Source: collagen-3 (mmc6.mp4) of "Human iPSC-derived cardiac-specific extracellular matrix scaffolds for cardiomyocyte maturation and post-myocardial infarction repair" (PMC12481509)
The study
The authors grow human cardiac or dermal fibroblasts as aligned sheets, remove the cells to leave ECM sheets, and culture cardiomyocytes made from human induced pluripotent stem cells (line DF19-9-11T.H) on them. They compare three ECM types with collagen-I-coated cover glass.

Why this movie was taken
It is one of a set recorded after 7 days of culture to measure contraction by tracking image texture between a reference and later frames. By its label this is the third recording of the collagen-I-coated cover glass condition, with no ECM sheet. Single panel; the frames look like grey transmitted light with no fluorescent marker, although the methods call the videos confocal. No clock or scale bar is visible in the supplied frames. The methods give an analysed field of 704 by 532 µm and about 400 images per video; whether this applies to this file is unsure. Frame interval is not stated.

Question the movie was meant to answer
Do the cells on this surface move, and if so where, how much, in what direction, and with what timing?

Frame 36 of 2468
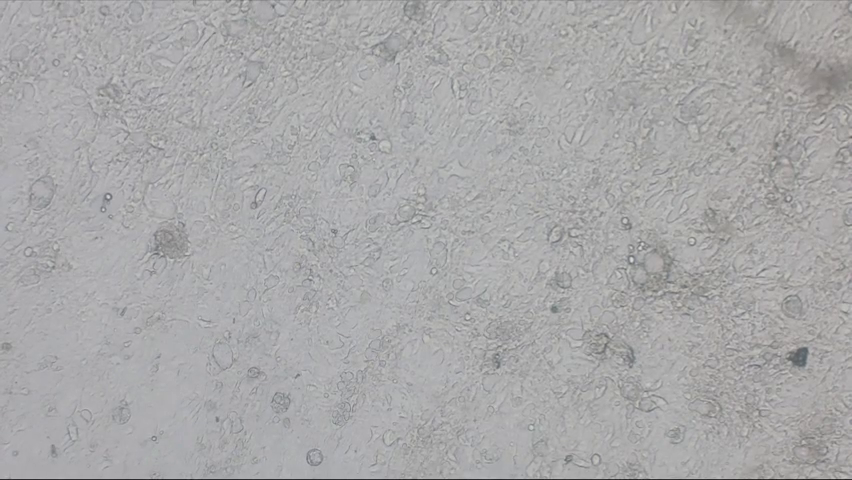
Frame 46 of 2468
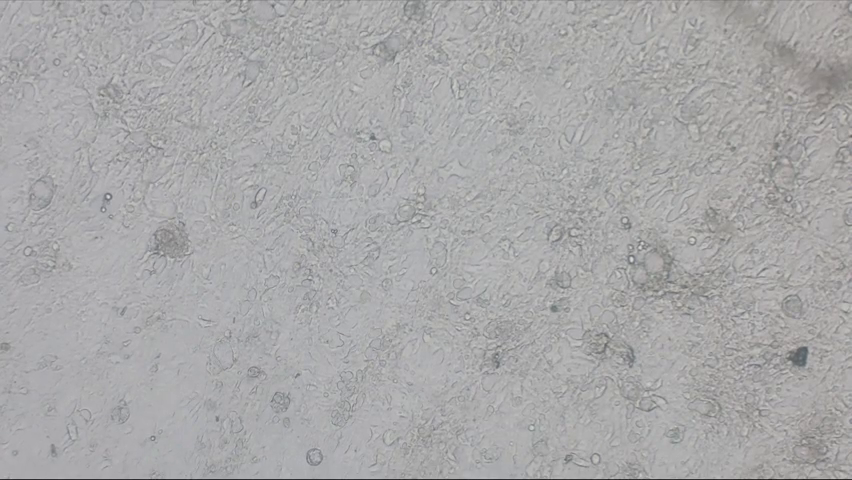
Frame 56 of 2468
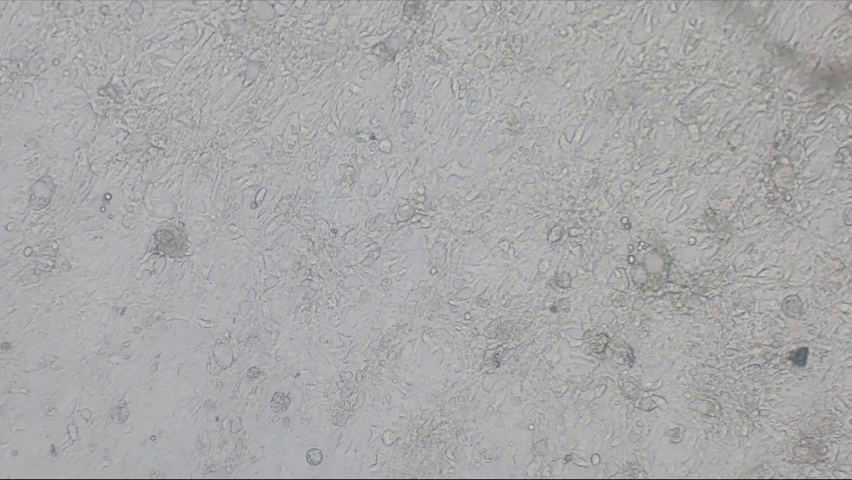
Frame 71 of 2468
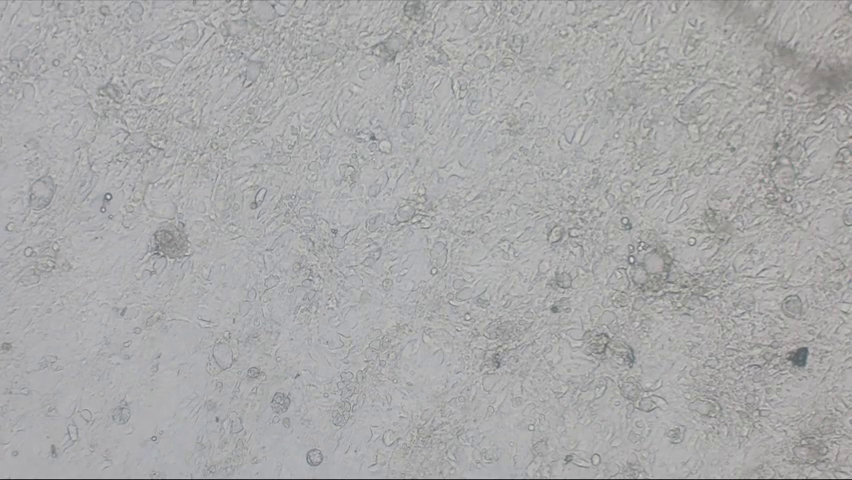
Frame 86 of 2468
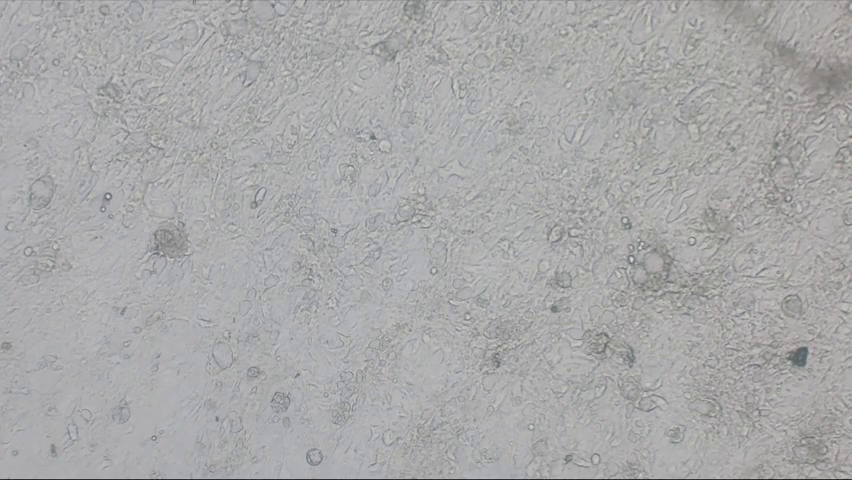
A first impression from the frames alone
A second, regular rhythm of about 40 frames carries the whole culture almost rigidly and slides past the 44-frame beat. Seen: all structures shift together with almost no change in spacing and a very slight rotation, first around frames 26-31, then at 61-66 and 456-466. The kymograph shows the same repeated ticks at the edge of the dark body. The lag to the beat changes, and by frame 1291 the two motions overlap, so this is not a late phase of the visible contraction. Inference: a regular period so close to the beat is odd for random vibration. Candidates are a loosely seated cover glass tugged by a beating region outside the field, a mechanical or camera oscillation, or an operator's pulse reaching a hand-supported camera. If tissue is the source, two uncoupled pacemaker domains share one glass and the glass acts as a force sensor. An instrumental source is at least as likely.

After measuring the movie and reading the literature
A second beat rocks the whole field
While the heart cells in view beat about every 44 frames, the whole picture is also rocked almost as one stiff piece about every 40 frames by a second, independently timed pulse; its source is unseen, and may be beating tissue outside the view or movement of the microscope or camera.

The cause is untested, and the one test that could separate a moving sample from a moving camera was undecided. What is firmly seen is the motion.

A sheet of human heart cells on collagen-coated glass should show patches of cells shortening together. This movie shows that, and something else. The cells in view contract about every 44 frames. Over that, the whole picture, from flat cells to rounded debris, is rocked as one body about every 40 frames. Tracking finds 56 local beats and 61 rigid pulses; the pulse slips more than four full cycles past the beat, so it is no echo of it. The first reader's observation is right, though the rhythm is no more regular than the beat: both vary by about 10%, and two long intervals occur near frames 1238-1342.

The motion is that of a stiff plate: 1.08 px, a turn of 0.3 mrad, very little strain, and a pivot far outside the view. Its time course is close to the local twitch.

Two of seven movies analysed have such a rhythm. The five opened lack it, including both others in the collagen condition. The second case, probably hDF-1, has a different period, 57.6 frames, slower than its local beat. Its fit is poorer and its pulse slower than the local twitch. Different periods argue against one fixed instrument vibration, but two of seven also suits an occasional unsteady mount.

My reading is a beating region outside the field, on its own pacemaker, tugging a loosely held support: about 0.58. Camera, mount or stage movement keeps 0.25. A human pulse looks unlikely at about 25 frames per second, a rate inferred from plotted beat rates that this movie itself does not fit well.

Independence has limits. Neither rhythm's intervals depend on the other's phase across this movie, yet there is a near-lock at 1384-1584 and intervals of both shorten together twice, perhaps dropped frames. In the second movie a tiny dependence, about one frame, reached significance but lies below the sampling step.

The paper's text, Fig. 6 and searched supplement do not report the motion, and its strain measure would ignore it. The nearest opened paper, PMC8313529, has spheroids moving a spring-held glass plate and synchronising. What is left as new is modest: an ordinary culture support apparently rocked by an unseen rhythm, and a caution for displacement-based beat counts. Marks on dish and glass, a wide view, and blocked contraction would settle it.

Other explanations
(1) Camera, phone mount or stage movement: 0.25. For: nearly pure rigid motion; the shading test did not exclude it; only 2 of 7 movies show it, as an occasional unstable mount would. Against: twitch-like pulse, single pauses, different periods in the two movies. (2) Operator's pulse or breathing: 0.06. Matching local periods to plotted rates suggests about 25 frames/s, making the rigid rhythms about 37 and 26 per minute, an unlikely pulse. But the rate is inferred, and this movie's own beat (0.57 Hz at that rate) does not fit the three collagen points (0.42-0.47 Hz), which weakens it; at 60 frames/s a pulse would fit. (3) Detached or bridging cell sheet rather than glass: 0.09. For: more plausible in other12. Against: very low strain and a distant pivot here. (4) Late phase of the visible beat: below 0.01; 4.4 cycles of slip. (5) Tracking or codec artefact: below 0.02; 5 of 7 movies give none.

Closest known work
Nearest opened: PMC8313529 (passages). hiPSC-cardiomyocyte spheroids between a dish and a spring-held glass plate; beating moves the plate, and paired spheroids synchronise. Same: tissue moves a glass body. Differs: purpose-built, vertical, synchronising; here routine flat culture, lateral rocking, no detected entrainment. PMC9299844 (passages): multiphasic contraction of hiPSC-cardiomyocyte monolayers on rigid glass or plastic, lost on detachment; no second period or rigid support motion seen in what I read. PMC6895104 (passages): adaptive-reference DIC for moving samples without a stationary reference. Abstracts only, not opened: PMC4452796, PMC3123623, PMC7231360, PMC6985253. Left as new, if the reading holds: an unseen domain rocking an ordinary culture support, in 2 movies. Eight searches of open papers cannot exclude an earlier report.

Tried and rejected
Camera-or-sample test by coarse shading: undecided after H.264 controls at two compression levels. Upper-right dark band as fixed reference: coarse gain 0.18 against 0.26 elsewhere, not used. Weak coupling: suggested by the near-lock at 1384-1584, the phase slowing near 0.67-0.70, and the 0.50 interval correlation, but whole-movie phase dependence is null here. In other12, local interval against rigid phase gave no shifted surrogate as large (p printed 0.00), R2 0.026, about 1 frame; too small for 5-frame sampling to trust, but it goes against complete independence there. 'Off-beat power' is 0.4-0.8 in several movies lacking the rhythm, so it was rejected as a detector. mmc7 could not be opened.

